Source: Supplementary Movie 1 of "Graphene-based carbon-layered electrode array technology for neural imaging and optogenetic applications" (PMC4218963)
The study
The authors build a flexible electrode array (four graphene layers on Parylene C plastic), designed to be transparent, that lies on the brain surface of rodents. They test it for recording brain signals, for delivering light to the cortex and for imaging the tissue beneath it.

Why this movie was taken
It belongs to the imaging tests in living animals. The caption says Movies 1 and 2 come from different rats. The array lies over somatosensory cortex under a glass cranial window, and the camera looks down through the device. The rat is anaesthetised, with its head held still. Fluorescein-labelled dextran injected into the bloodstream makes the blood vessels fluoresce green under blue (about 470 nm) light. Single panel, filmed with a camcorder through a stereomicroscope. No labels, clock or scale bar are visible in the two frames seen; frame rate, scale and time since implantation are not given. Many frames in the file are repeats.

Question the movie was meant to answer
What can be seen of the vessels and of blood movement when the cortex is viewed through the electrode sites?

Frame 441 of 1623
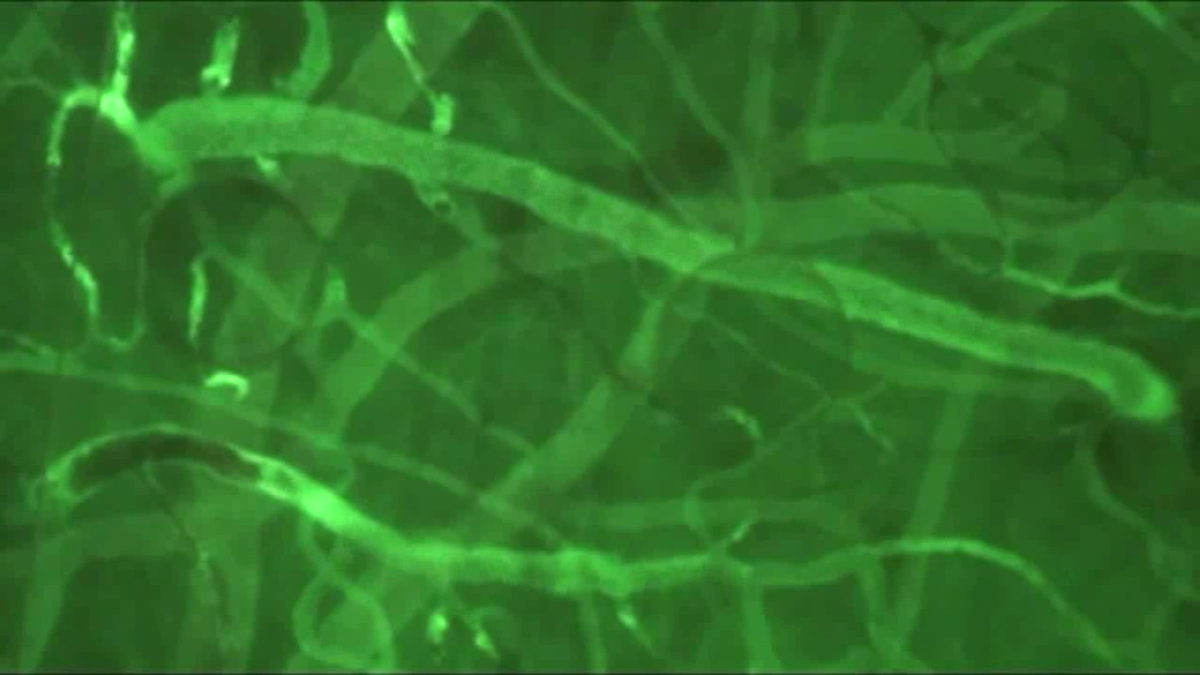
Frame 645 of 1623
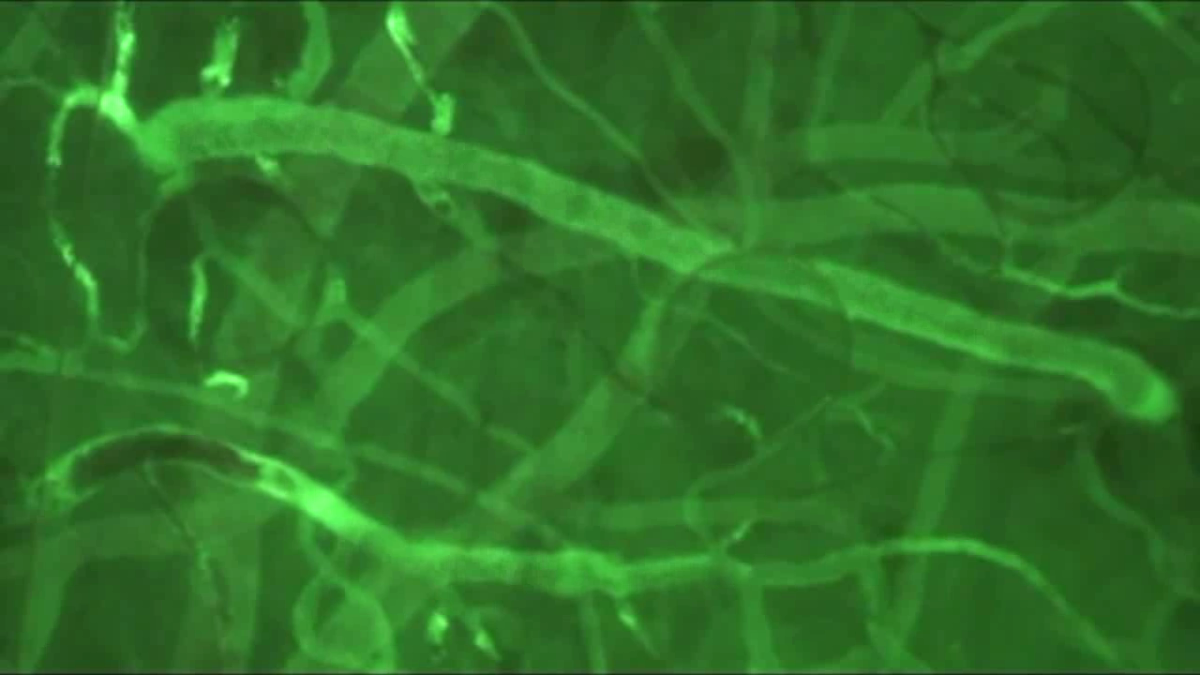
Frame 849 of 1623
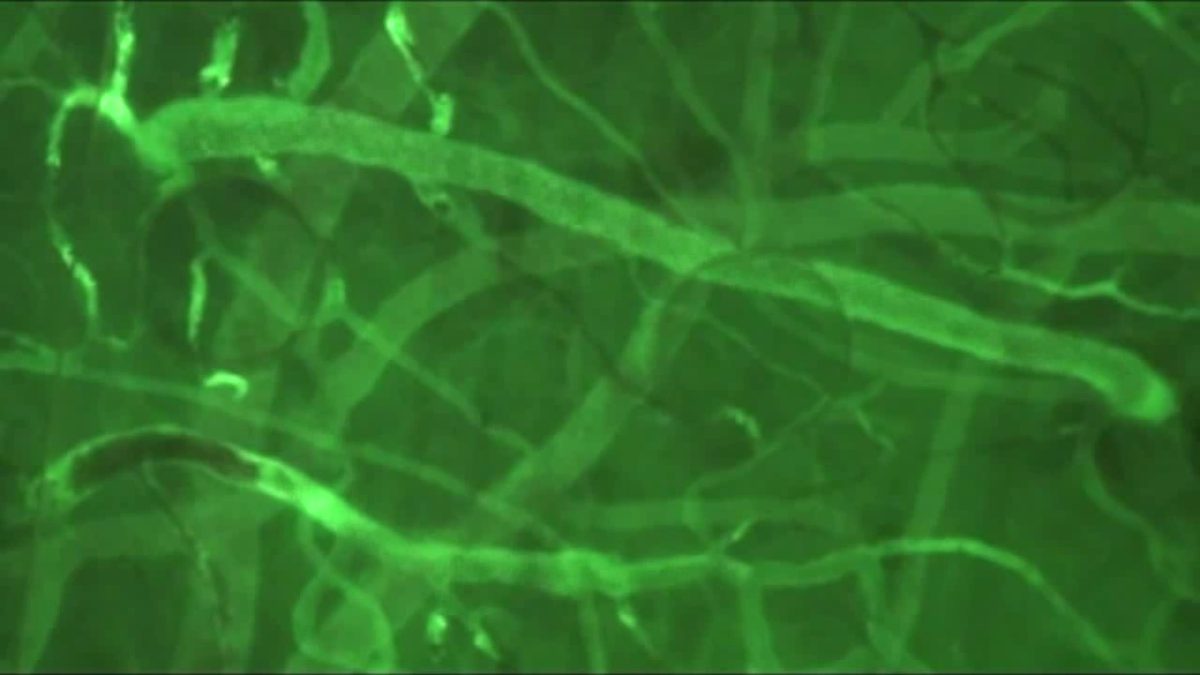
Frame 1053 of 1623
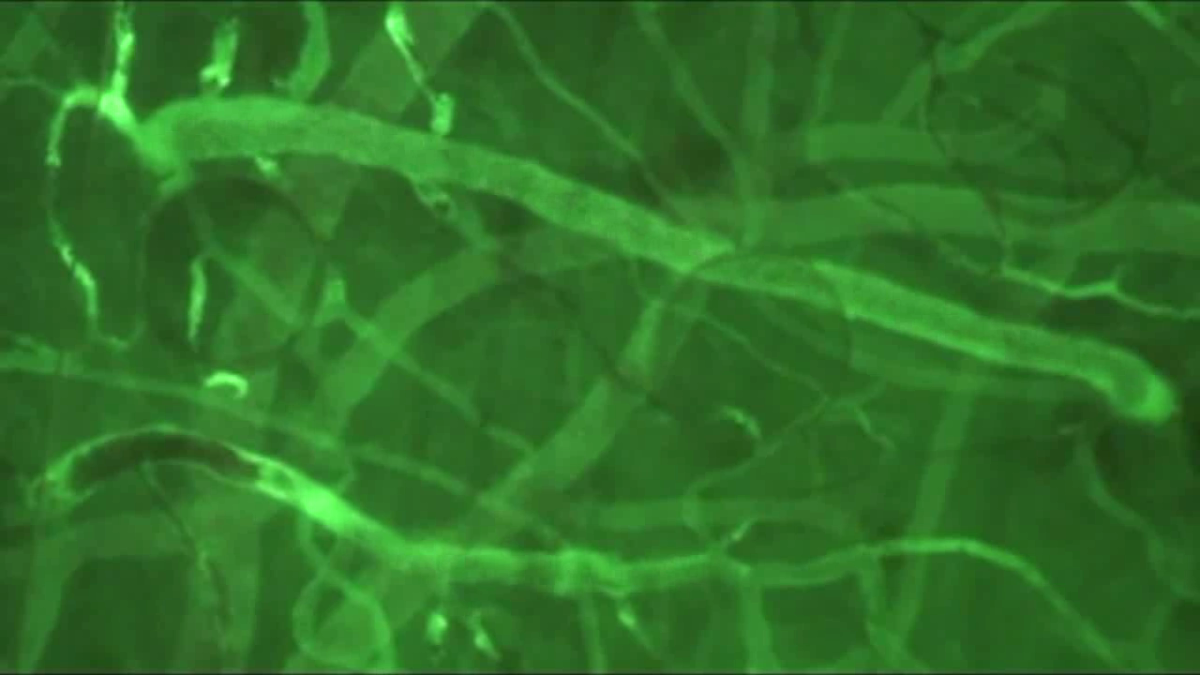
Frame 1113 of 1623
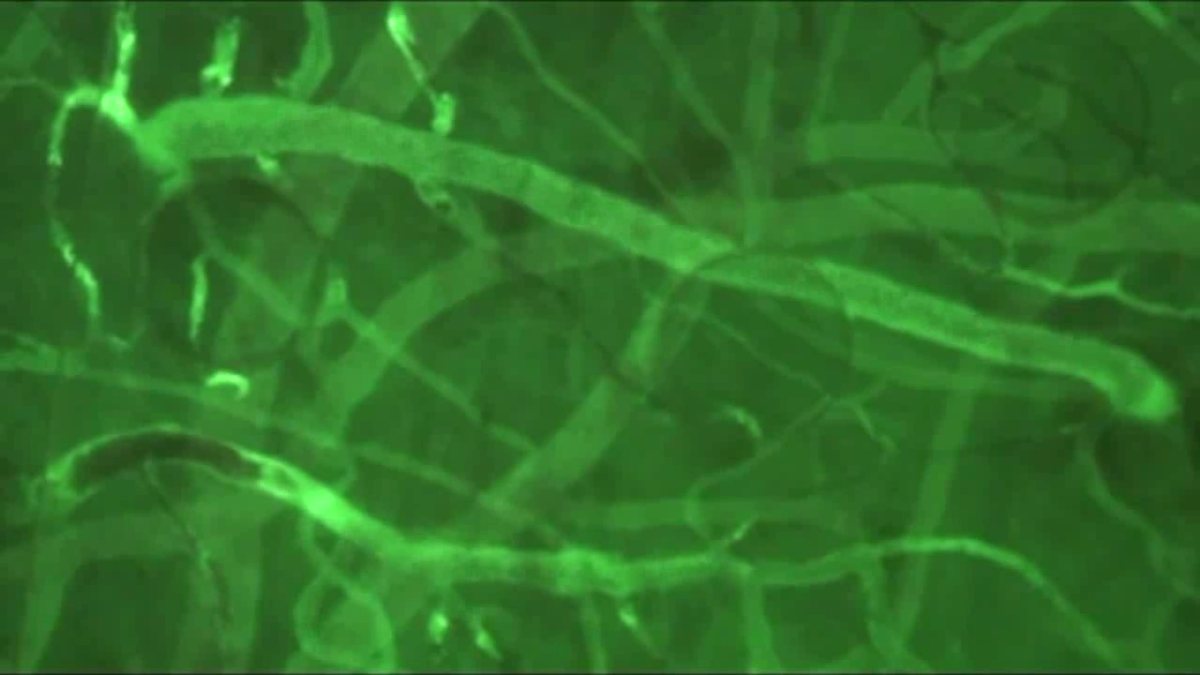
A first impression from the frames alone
A nearly stalled vessel changes contents while the plasma segments adjoining it stay fixed. Seen: the lower bend gains dextran from about frame 350, is a continuous U around frames 441-695, and is dim again after about 755. The bright segments on its upper limb keep their brightness and position. Known: dextran marks plasma and red cells exclude it. Inference: if the upper limb is plugged, plasma and red cells may enter and leave the bend through its other limb, as a slow tidal exchange through one open end. Red cells crossing one at a time at very low flow is an alternative.

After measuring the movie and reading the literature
Plasma clears along a thin vessel, once
In one thin vessel beside an electrode, dyed plasma built up and later cleared in order towards the large vessel it joins while a dye-filled side arm stayed the same; this suggests a slow channel with two openings, but only one of four brightness changes had a direction that fits, so back-and-forth flow is not excluded.

What could not be shown comes first. Individual red cells, vessel diameter and speed are not measurable, and only one of four brightness transitions in this vessel runs in the direction my reading needs. Cause and mechanism are untested.

The observation is real. Fluorescein-dextran labels plasma and red cells exclude it (established). In one thin U-shaped vessel, the bend and right limb brighten from about frame 340, dip partly, and dim from about frame 700. The rise of 4.1 and fall of 7.3 grey levels compare with a background SD near 0.4; four of four dye-filled static segments change by at most 0.4 over the fall. The upper limb is constant in its bright part, though its lowest end changes with the corner.

The final fall has an order: bend at 706-709, lower limb 712-714, upper limb about 750, a delay of 37 frames (95% interval 19-56), with 0 of 19 quiet windows as ordered. As the bend dims, the stub at the large vessel brightens, while eight of eight points on the large vessel and tributary change by less than 1. I infer that a plasma column moved from the bend into the large vessel, with cell-bearing blood entering behind it. A faint second leg joins the corner to the vessel below; its fall exceeds 27 of 27 controls, its rise does not, and blur from the corner may contribute. So two open ends are more likely than not (about 55%).

The reader's interpretation is partly supported: the adjoining segment is static and exchange occurs through the right limb. A closed other end is disfavoured, not excluded (about 20%). The rise and both edges of the dip give no matching direction. A second vessel in the same movie brightens first and dims last at its right end, which would fit in-and-out movement, though no uncertainty was computed. Back-and-forth movement between two open ends remains possible, as does plasma skimming without any stop. The unchanging arm may be arrested or may carry plasma only.

Compression refreshes every 12 frames quantise edges, but the delay spans several. Movie 2 gave no equivalent (0 of 1).

The source paper uses the movies only to show that flow is visible; text, Figures 1, 5 and 6 and the supplement report nothing on this. Transient stalls and fluctuating red cell content in cortical capillaries are known. The nearest paper opened is PMC10495839; what remains new is a single example under an electrode array, of modest interest.

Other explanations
(1) Reader's tidal exchange through the right limb with the other end closed: about 20%. For: static upper limb; plasma leaves by the right limb; the rise has no resolved direction; in the second vessel the right end brightens first (292-305, hairpin 339) and dims last (hairpin 982, right end 1018), a pattern expected of in-and-out movement through one end (no uncertainty computed). Against: the fall starts at the far end of the supposed closed pocket; a second leg exists and falls with it (27 of 27 controls). Back-and-forth movement in a channel open at both ends is not separable from my reading and is included in the 55%. (2) Continued one-way flow with fewer red cells (plasma skimming) or cells one at a time: cannot be separated from a stall; also within the 55%. (3) Calibre or depth change: about 10%; diameter not resolvable, but does not readily explain stub brightening. (4) Filling from the large vessel: about 8%; its upper stream does move leftward, but the stub dims at the onset and there is no large-vessel step at 708. (5) Drift, focus, illumination or codec artefact: about 7%; static segments do not follow, sharpness has no step at 700, the fall spans several refreshes, but compression does quantise low-contrast edges.

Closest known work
Nearest opened: PMC10495839 (passages), spontaneous capillary stalls in mouse cortex by Bessel two-photon imaging, most individual events under 8 s. Same: a brief reversible event in single small vessels. Differs: mouse, no array, resolved capillaries; here a stall itself is not shown. Also opened as passages: PMC12340613, stalls of a few seconds lower oxygen; PMC13334891, review listing OCT work in which isoflurane and acute windows raised stall number; PMC6750893, red cell partitioning at bifurcations makes hematocrit uneven and flow fluctuate, which could give plasma-rich periods without a plug. PMC5919759 and PMC9204343: search openings only, obstructed capillaries recanalise or are pruned. Left as new: one example, under a graphene array in a rat, of plasma clearing in order past an unchanging dye-filled arm. Literature searched was only the open part.

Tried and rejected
Drift, exposure, focus: not supported. Single-refresh artefact: the bend edge coincides with a refresh but the limb falls 2-6 refreshes later. Global-mean pulsation (about ±0.3 grey levels, period ~46-55 file frames) too small. Against my reading: rise and both dip edges lack the bend-to-limb order; corner area-time 673 is noisy; 130-150 px bin poorly fitted; leg rises within controls; lower vessel also falls by 1.0-1.1; lower end of the upper limb changes. Static-limb edge estimate unstable and unused. Lower stream of the large vessel gave no consistent direction. Positive control: the same movie's upper stream of the large vessel shows a clear ordered leftward delay (-12 to +33 frames), by cross-correlation rather than step timing. Part of a check failed and was rerun in a check. Frame rate and scale are not given, so no speed is claimed.

